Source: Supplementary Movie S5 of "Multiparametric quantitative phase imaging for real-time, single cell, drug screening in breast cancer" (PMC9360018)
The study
The authors use label-free quantitative phase imaging, in which the phase shift of light through a cell is converted to cell mass, to follow cultured human breast cancer cells exposed to drugs or to solvent alone.

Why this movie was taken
It is a solvent control. The supplement lists it as a cluster of BT-474 cells treated with DMSO, with no drug. File order and caption agree, but the first frame shows what could be a single elongated cell, so the cell line and the word cluster are not certain from the images. One panel: colour gives mass per area, from blue (0) to dark red (2 pg/µm²), with no fluorescent marker. The green line is probably the automatically segmented boundary, as in the paper's figures. Locations were imaged every 20 min, starting about 3 h after solvent was added; the printed clock runs from 0 to 72 h. Scale bar 20 µm.

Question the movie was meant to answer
What happens to the mass, shape and number of the outlined cells over time in solvent alone?

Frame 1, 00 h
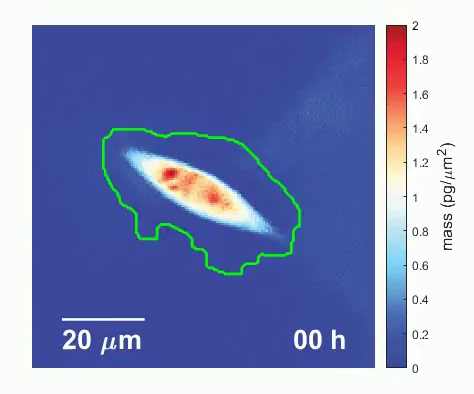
An adherent breast cancer cell grows by taking up nutrients and building protein, nucleic acid and lipid. Its dry mass roughly doubles before mitosis splits it between two daughters. Phase imaging weighs that material without a label, so growth, division and death can be read from one cell lineage. Here the medium contains only DMSO, so the movie should give the baseline against which drug effects are judged.

At the start, the outlined object is most likely one interphase cell, spread and polarised along one axis. It is about 40 µm long and 10 µm wide, holds roughly 300–320 pg, and tapers to thin tips that probably adhere to the dish. Mass per area is lowest at the tips and exceeds 1 pg/µm² through the thick middle, where the nucleus should lie. Two main dense spots, about 1.6–1.9 pg/µm² and 12 µm apart, are probably nucleoli in one elongated nucleus, though two tightly apposed cells cannot be excluded. The cell is neither rounded for mitosis nor blebbing or fragmented. A solitary spindle need not count against BT-474 here: the companion full-field control of that line also shows mostly separate, often elongated or angular cells. The boundary encloses nearly four times the area of the dense body, so its area overstates spreading.

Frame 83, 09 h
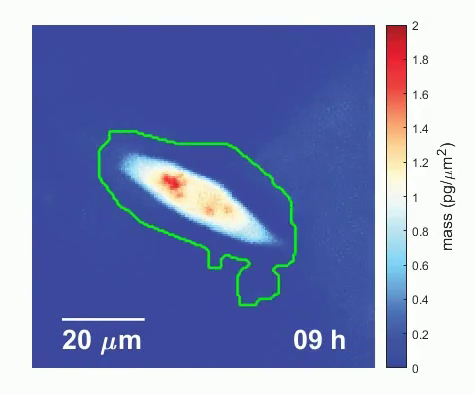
The cell stays in interphase and grows slowly while spreading slightly, without rounding, dividing or migrating appreciably. Its dry mass rises from about 300–320 to 340 pg, near 4 pg/h, while its footprint widens from about 300 to 345 µm² and mass per area through the middle falls from about 1.3–1.4 to 1.1–1.2 pg/µm². That pairing fits flattening, probably through actin and adhesion remodelling, that outpaces the new material: the cell gets thinner while gaining mass. The gain is gradual and shows only across hours, because single readings scatter by about 10 pg.

Inside, two small spots about 4 µm apart stand out from about 4 h and persist, so they are the better candidates for nucleoli. The denser patch toward the opposite end is irregular and pulses: it exceeds 1.9 pg/µm² in the first two hours, fades to about 1.5 by 5 h, and surges again at 6–9 h. My earlier nucleolar reading of that patch now looks less secure: it could be clustered perinuclear organelles or lipid droplets, though a merging nucleolus remains possible.

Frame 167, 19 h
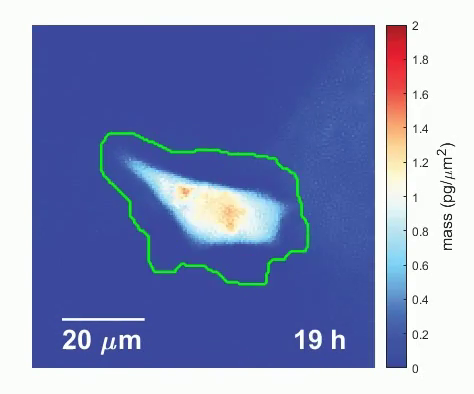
The cell is breaking its spindle symmetry and becoming a wedge with a broad front and a narrow rear, but the change is not yet stable. Until 14 h it only fluctuates, flattening at 11 h and then becoming slimmer and denser. At about 15 h one pointed tip opens into a thin sheet about 10 µm wide, at 0.6–0.8 pg/µm². Branched actin assembly probably drives this protrusion, and the straight edge between two corners suggests contractile actin strung between adhesions.

At 18 h, for a single 20-min sample, the cell snaps back to a spindle: the sheet closes to a point, the footprint drops from about 390 to 345 µm², and the middle thickens to 1.4–1.6 pg/µm² while total mass stays near 365 pg. A brief actomyosin contraction or loss of front adhesion could do this. One step later the front has reopened and is broader than before, so the wedge is re-established quickly, perhaps on adhesion sites left in place. By 19 h the thick body has shifted a few micrometres toward the broad end, drawing the rear into a tail whose tip has barely moved. The cell has polarised, perhaps to migrate, but has not released its rear.

The rear dense patch weakens after 17 h, and the two supposed nucleoli have given way to one irregular patch, so that reading weakens too. The cell remains undivided, and its mass has risen from about 345 to 370 pg.

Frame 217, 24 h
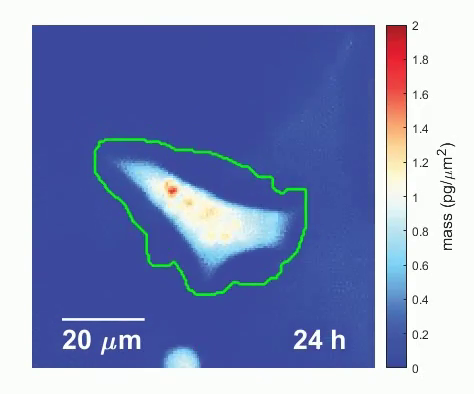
The cell stays put and trades its two-ended polarity for a three-cornered shape, so the migration I suggested at 19 h is not happening. The broad front barely advances, and the narrow tail thickens and pushes its tip back slightly instead of releasing. A side corner forms between 19 and 20 h. At 21 h the cell narrows to a band and the corner vanishes, but only for about one 20-min sample; it then reappears in the same place and lengthens to 24 h. Quick recovery at one site suggests that adhesions there outlast the brief contraction. Competing protrusions probably hold the body in a tug-of-war, and the inward-curved edges between corners fit actomyosin tension between adhesions.

The rear dense patch flares at 20 h, fades, returns at 22–23 h and shrinks again. Such rapid changes favour mobile organelles or local thickening over a nucleolus. The spot in the broader part also comes and goes, leaving several weak spots whose identity is open.

The outlined cell has not divided; its mass, about 390–400 pg, rises only slightly over these hours. A separate round object, about 8 µm across, appears at the field edge; it could be a loose cell or debris.

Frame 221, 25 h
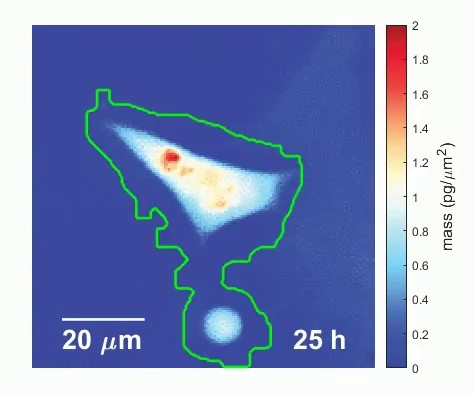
The cell holds its three-cornered, spread shape and has not divided; the outline now takes in a second body only because the boundary has merged with the round object from the field edge. That object lies about 10 µm sideways from its earlier position relative to the cell, so it is probably drifting rather than attached, and no dense bridge joins them. It is about 9 µm across and thin, at roughly 0.7 pg/µm², giving near 45 pg, perhaps a tenth of the cell. That makes a shed cell fragment or debris more likely than a daughter or intact cell. Any jump in outlined mass here is therefore not growth, and the apparent shift of the cell is mostly recentring of the view.

The broad front pulls back at one corner and draws into a fine tip, while the side corner persists, so the tug-of-war continues. The rear dense patch flares again, widening to about 4–5 µm and exceeding 1.8 pg/µm², which fits local gathering of organelles or thickening.

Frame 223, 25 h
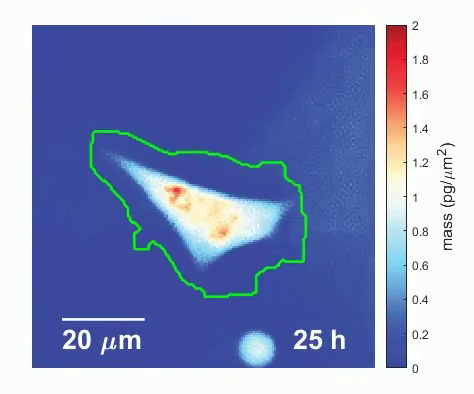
The cell keeps its three-cornered shape and stays in interphase, while the material inside it rearranges within the same clock hour, probably one 20-min step. The rear tip, side corner and drawn-out front corner barely change relative to one another, so the opposing pulls look balanced over this short time, presumably through adhesions that hold under actomyosin tension.

Inside, the compact rear patch loosens into an irregular, partly ring-like cluster around a lighter centre, and its peak falls from above 1.8 to about 1.7 pg/µm². Such fast reshaping, with no matching change in outline, favours moving vesicles, lipid droplets or other organelles over a nucleolus or simple thickening of the whole region. A weaker spot near the side corner persists.

The round object shifts about 8 µm relative to the cell and now lies outside the boundary, which supports a loose body. The resulting fall in outlined mass reverses the earlier merge and is not loss from the cell.

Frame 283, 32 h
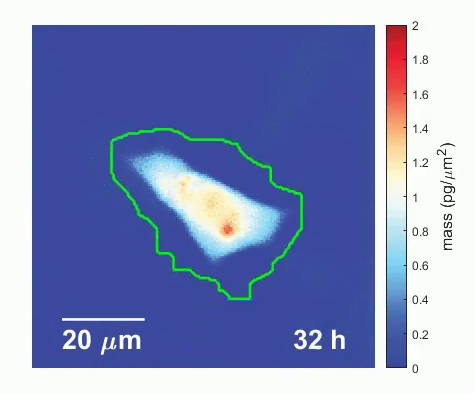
The cell stays in interphase and remodels its ends: the narrow rear tip opens into a blunt, thin edge by 26 h, narrows somewhat around 29 h, then broadens again. End to end the cell shortens from about 44 to 40 µm as the drawn-out front corner pulls in. The side corner holds. Renewed actin assembly at the rear probably drives the widening, so the tug-of-war continues without net migration.

The rear dense patch pulses repeatedly, exceeding 1.8 pg/µm² at about 26, 28, 29 and 30–31 h and breaking up in between; it reaches about 6 µm across at 30 h and is nearly gone at 32 h. These swings fit organelles or vesicles gathering and dispersing, or brief local thickening, rather than growth. The spot near the side corner weakens around 27 h but returns in the same place and becomes compact. It borders a smooth oval region, so that region may be the nucleus and the spot a nucleolus.

The loose round body has left the field. Cell mass stays near 420–450 pg, and any gain over these hours is within the scatter.

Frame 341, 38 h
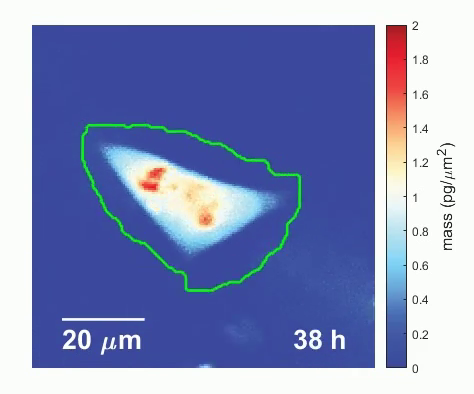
The cell stays in interphase and grows while returning to a drawn-out three-cornered form, lengthening again from about 40 to 44 µm. Until 34 h both ends are blunt; from 35 h the front gathers into a tip, and by 38 h the rear has narrowed too, while the side corner holds. The footprint expands by about an eighth, from roughly 455 to 515 µm², but mass per area hardly falls, because total mass rises from about 435 to 480 pg. The cell is therefore spreading with added material, not simply thinning, while actomyosin probably straightens the edges between adhered corners.

The rear dense patch surges at 33 h, fades at 34 h, returns at 35–36 h, loosens at 37 h and forms two dense lumps by 38 h. Repeated regrouping in one place favours organelles or vesicles collecting beside the presumed nucleus. The spot near the side corner splits, weakens and becomes compact again without leaving its region, so my nucleolus reading is less secure, though a turning nucleus could do this.

Faint drifting material briefly enlarges the boundary at 34–35 h; that is not growth, and the mass gain given here is for the cell body alone.

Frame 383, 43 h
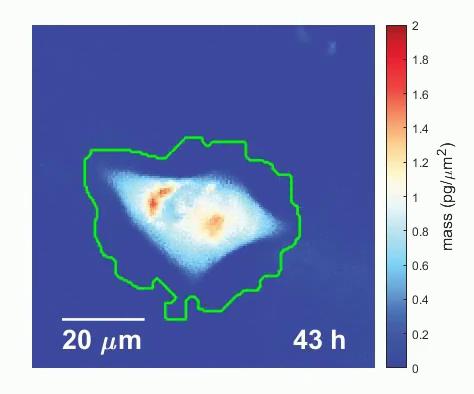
The cell stays in interphase and broadens its middle, spreading sideways instead of migrating. From 39 h the edge opposite the side corner bows outward, so the triangle becomes kite-shaped and widens from about 20 to 24 µm while its length holds near 43–44 µm. Actin-driven protrusion probably pushes out this formerly taut edge between anchored tips. The footprint grows from about 515 to 600 µm², and by 43 h much of the body has fallen from about 1.1–1.2 to 0.9–1.0 pg/µm². This is flattening and not mass loss: total mass moves from about 475 to 490–500 pg, a small rise.

The rear dense patch fades at 39 h, enlarges at 40 h, fades again at 41 h and becomes a curved band by 43 h. Beside it lies a pocket near 0.7–0.8 pg/µm², perhaps a thin region or watery vacuoles, with organelles crowded along its border. The spot near the side corner elongates, spreads by 42 h and weakens to about 1.4 pg/µm², within the presumed nucleus. Nucleolar remodelling or nuclear rotation could do this, but so could overlapping organelles.

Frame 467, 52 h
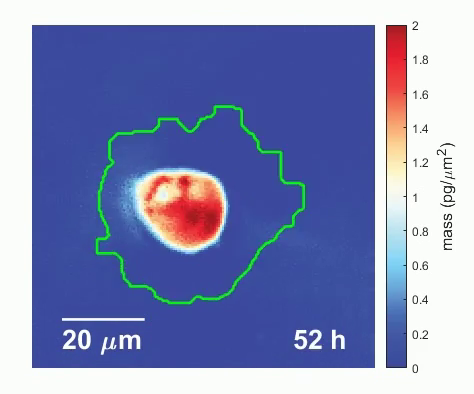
The cell gives up its spread shape at 52 h and rounds up within about one 20-min step, most likely entering mitosis. Mitotic cells generally loosen adhesions, tighten cortical actomyosin and raise internal pressure, making room for a spindle. Preparation is visible first: the side corner is blunt by 49–50 h, and early in 52 h the cell is still a kite but has shortened from about 42 to 37 µm. In the next step the remaining corners have pulled in, leaving a smooth body about 22 × 21 µm. A faint fringe toward the former rear may be retraction fibres or leftover lamella.

Mass per area climbs to about 1.4–1.9 pg/µm² while the footprint falls from roughly 600 to 350 µm². Both states give about 530–550 pg, so the cell has thickened, not suddenly grown. Before rounding it was still growing slowly, from about 495 pg at 43 h to 530–550 pg at 50–51 h. The lack of blebs or fragments argues against apoptosis, but chromosomes cannot be identified, so stress-induced rounding or detachment remains possible.

Beforehand, the rear patch fades by 46 h, then regroups as dense granules around pale pockets, which fits organelles bordering vacuoles. One pale pocket remains. Two spots about 5 µm apart persist within the presumed nucleus at 46–50 h, strengthening the nucleolar reading.

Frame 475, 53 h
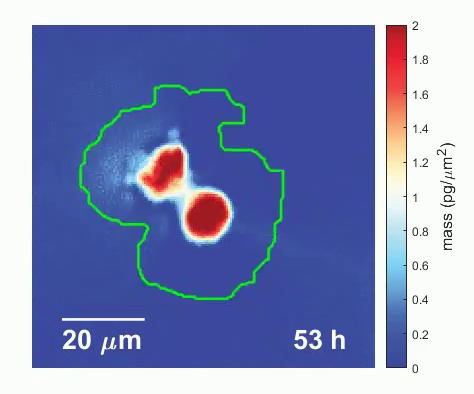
The cell divides, as its rounded body becomes two joined bodies within about an hour. This makes mitosis the likely explanation for the earlier rounding. After 52 h it first tightens into a smooth sphere about 20 µm across, loses its pale pocket and rises to 2 pg/µm² or more through most of its interior. It stays round at the start of 53 h, then splits quickly, within roughly one 20-min step. A contractile actomyosin ring has presumably pinched it, leaving a neck about 5–7 µm wide, so abscission is not evident.

The bodies are similar in footprint, each about 12–14 µm across, suggesting fairly equal daughters. One stays round. The other is angular, with small thin projections toward the fringe at the former rear, and may be reattaching along retraction fibres or blebbing. Apoptotic fragmentation looks less likely but needs later respreading to exclude. Because the scale saturates, mass partitioning cannot be measured precisely here.

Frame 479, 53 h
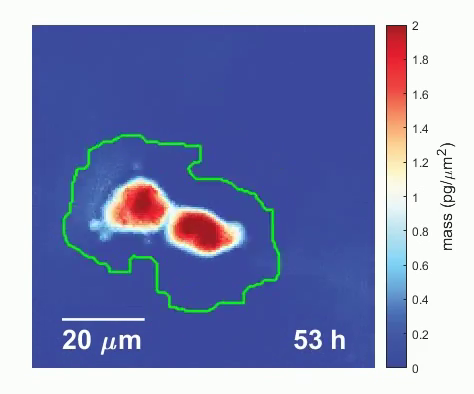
The daughters begin leaving their mitotic shape within roughly one 20-min step, which fits late cytokinesis and early respreading. The daughter nearer the former rear loses its sharp angles and broadens to about 16 × 13 µm, while much of its body falls to about 1.5–1.8 pg/µm² around a denser core. That pairing suggests flattening as cortical tension relaxes and adhesions rebuild. The other daughter, round a step earlier, elongates to about 18 µm and puts out a thin lobe, near 0.8–1 pg/µm², at the pole facing away from its sister. This could be a new actin-driven protrusion or a polar bleb, which relieves cortical pressure in many dividing cells.

The broad neck has shortened to a tight constriction, but the daughters still touch, so abscission cannot be judged. The pair also turns by about 20°, probably because its attachment is loose. Both bodies remain intact, weakening the apoptosis alternative, although small projections persist beside the rear daughter.

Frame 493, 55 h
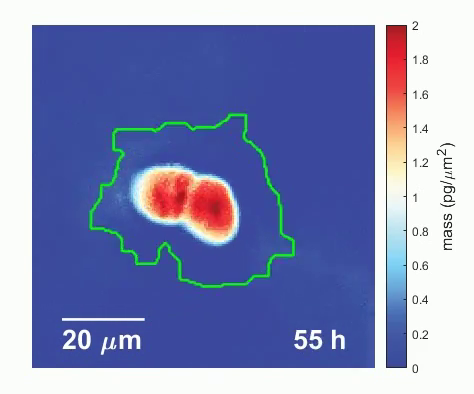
The daughters pull together instead of spreading apart, so respreading had not truly begun at 53 h. By early 54 h the thin lobe on the front daughter has withdrawn and that cell is spherical, near or above 2 pg/µm², which favours a short-lived polar bleb. The pair shortens from about 33 to 26 µm, and the tight constriction becomes a contact about 10–12 µm wide. Cell–cell adhesion, probably E-cadherin, could flatten the daughters against each other as epithelial cells often do after division. Furrow regression into one binucleate cell could look similar, but a groove and a faint line between the bodies persist, favouring two cells.

The rear daughter relaxes first, thinning to about 1.4–1.6 pg/µm² later in 54 h, then partly thickening again. The front daughter follows only at 55 h, elongating as its density falls to about 1.6–1.8. Smooth edges and the loss of the small projections further weaken apoptosis.

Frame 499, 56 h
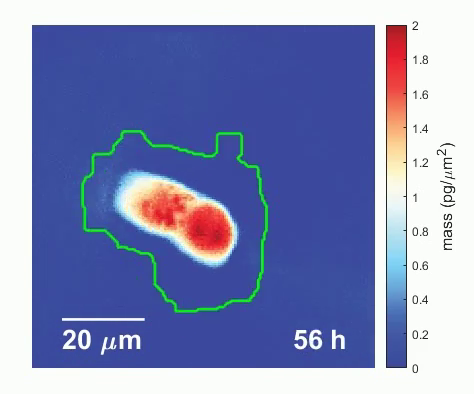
The rear daughter now begins to respread while its sister stays compact, so the two are leaving mitosis out of step. Within about one 20-min step the rear cell stretches away from the contact and lengthens the pair from about 27 to 32 µm; it then adds little length but opens a broader, thin margin at 0.5–0.9 pg/µm². Its outer half falls to about 1.0–1.3 pg/µm², leaving a mottled core near 1.5–1.7 beside the sister, which fits flattening rather than mass loss. The margin advances toward the faint fringe at the former rear, so retraction fibres may be guiding renewed actin protrusion and adhesion.

The front daughter remains about 12–13 µm wide at 1.7–1.9 pg/µm², so its relaxation at 55 h did not progress. Two dense spots about 4 µm apart now appear inside it, possibly nucleoli re-forming. The groove and paler line persist with a contact still about 10 µm wide, further favouring two adhering cells over furrow regression, though abscission remains unresolved.

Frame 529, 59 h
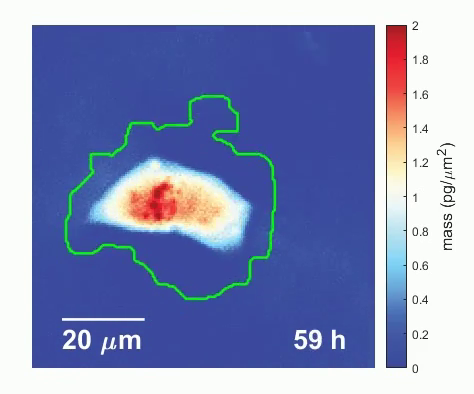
The daughters contract once more, then both respread and reattach. During 56–57 h the rear cell withdraws its thin margin and rounds, and the contact narrows from about 13 to 10 µm at the edges, or to 6–7 µm in its dense core, at the start of 57 h; it then begins to widen as the front cell becomes a sphere near or above 2 pg/µm². Cortical actomyosin probably still outweighs adhesion. The respreading I saw at 56 h was therefore reversible, and the two supposed nucleoli did not persist.

The balance flips by 58 h. The front daughter flattens first, reaching about 1.2–1.4 pg/µm² and growing a corner; the rear daughter then forms corners and a drawn-out tip, giving a pair about 40 µm long by 59 h. Total mass looks broadly conserved, at roughly 550–600 pg.

A dense band forms along the rear daughter's side of the contact, then breaks into lumps. It could be gathered organelles or the sisters' edges overlapping. The contact widens to about 15 µm and blurs, leaving only shallow notches. The earlier narrowing was modest, so it favours two cells only weakly, and this merging keeps furrow regression possible.

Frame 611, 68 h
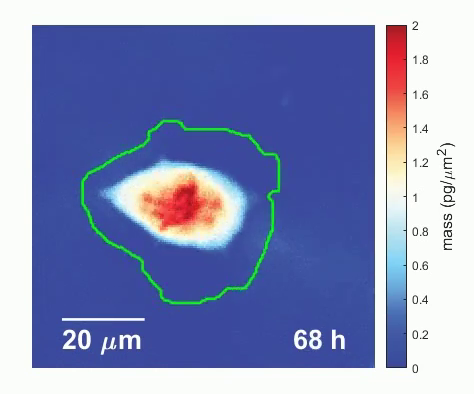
The two daughters now behave as one mechanical unit, and the last outward sign of division disappears. The front side first spreads into a thin corner at 60–62 h, near 0.6–0.8 pg/µm², then withdraws it. The notch between the daughters shallows and is gone by 63 h. By 68 h the outline is a smooth lemon shape about 36 µm long and 21 µm wide, probably under shared actomyosin tension. I leaned toward two adhering cells before, but late furrow regression into one binucleate cell is now at least as plausible. In other cells incomplete abscission can give a binucleate outcome (PMC5192180). Tightly apposed or overlapping sisters would look similar.

Dense material shifts from the rear half to the middle by 62–63 h, compacts at 65–66 h, then becomes branched, exceeding 1.8 pg/µm². As it centres, one small compact spot settles on either side of it, and from about 62 h to 68 h the two stay roughly 14–16 µm apart. They could be nucleoli in two separate nuclei, one from each daughter, with organelles gathered between; nuclear outlines are not visible, so nuclei cannot be counted directly.

Tiny specks beside the edges at 65–66 h may be retraction remnants. The body remains intact, and mass holds near 570–590 pg with no clear gain.

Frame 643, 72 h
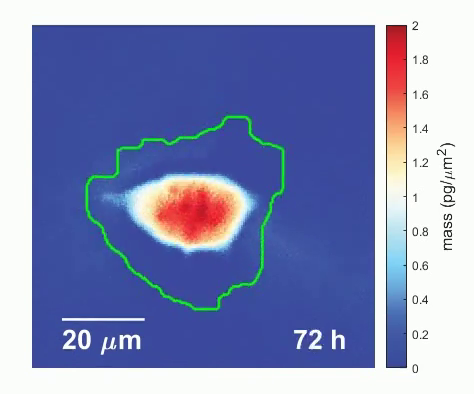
The joined body slowly tightens and thickens without parting again. Its thin margins narrow, and by 72 h its main part has shortened from about 36 to 32 µm and slimmed from 21 to 19 µm, while more of the middle exceeds 1.6 pg/µm². Cortical actomyosin is probably pulling material inward, as one drawn-out corner withdraws and leaves a faint strand, likely a retraction fibre still stuck to the dish. Total mass stays near 590–600 pg, so this is compaction, not growth.

The dense core keeps rearranging, but small spots persist on either side of it, still about 14–16 µm apart until at least 71 h. Having now held their places for about nine hours, they are better read as nucleoli in two nuclei flanking shared organelles, which fits either one binucleate cell or two tightly apposed sisters; no groove returns to decide between them.

In solvent alone, this lineage therefore survives, grows from about 310 to nearly 600 pg and enters division, but ends as one outlined body that has stopped gaining detectable mass. The loose boundary exaggerates its area, and one lineage cannot define the control population.

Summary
An adherent cancer cell balances actin protrusion and adhesion against actomyosin tension while it accumulates mass; at mitosis it loosens, rounds and divides that mass. This outlined cell begins as a spindle at 00 h, opens a broad front at 15 h, snaps back to a spindle for one sample at 18 h, and becomes three-cornered by 24 h. It keeps reshaping without net migration, and by 43 h has flattened into a wider kite. It rounds at 52 h within about one 20-min step, becoming thicker, not heavier, and cleaves at 53 h into two similar bodies. These stay in contact, respread reversibly and out of step, then flatten together at 58–59 h. The groove disappears by 63 h, and one body compacts through 72 h.

The cell grows throughout interphase: about 310 pg at 00 h, 420 at 25 h, 490 at 43 h and 530–550 at 50–51 h, near 5 pg/h, or one doubling in about 60 h. After division the pair together holds 550–600 pg, and from 60 to 72 h it gains nothing detectable. It never shows apoptotic fragmentation.

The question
The movie answers it for one lineage. Mass rises about 1.7-fold before mitosis and 1.9-fold by 72 h; the body reaches about 600 µm² before rounding, twice its starting footprint, so it thins while gaining mass. Values at 52–57 h are lower limits because the scale saturates, but at 55 h, when little is saturated, the daughters hold about 250 pg each, a nearly equal split. Shape goes from spindle to three-cornered to kite, rounds for division, then respreads and compacts (00, 25, 43, 52–53 and 72 h). Number goes from probably one cell to two joined daughters at 53–55 h; at 72 h, one binucleate cell and two apposed sisters both remain possible. The round object at 25 h, about 45 pg, is neither growth nor a daughter. For comparison, a companion BT-474 cell in doxorubicin rises from about 410 to near 490 pg by 24 h but falls to about 320 pg by 68 h, without dividing in the frames compared. Mass in the companion control field rises only about 1.2-fold, so this lineage grows faster than its population. There is no solvent-free comparison, so a DMSO effect cannot be defined, and no multicellular cluster is evident.

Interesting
First, the daughters lose their dividing groove by 63 h, about ten hours after cleavage, while two compact spots stay 14–16 µm apart on either side of a dense core from about 62 to 71 h. Two nuclei are likely; whether they share one cell is open. Failed abscission could make a binucleate, tetraploid cell, but tight apposition or overlap would look the same. Membrane and histone reporters, or fixing this cell at 72 h for DNA and E-cadherin, would decide.

Second, the daughters relax unequally at 54–56 h, and the rear one spreads and then contracts before both flatten at 58 h. Earlier, the undivided cell also collapses and recovers within single samples at 18 and 21 h. The sequences are clear; unequal or pulsing cortical tension and adhesion is a moderate guess. Myosin and paxillin reporters, with mild myosin inhibition and faster imaging, could test it.

Third, a dense patch beside the presumed nucleus repeatedly gathers and disperses within an hour or so, bordering a pale pocket at 43 h. Vesicles or lipid droplets around vacuoles could explain this. The pulsing is clear, its identity uncertain. Lysosome, lipid and nuclear dyes, with brief microtubule disruption, would help, alongside solvent-free cells to test a DMSO effect.

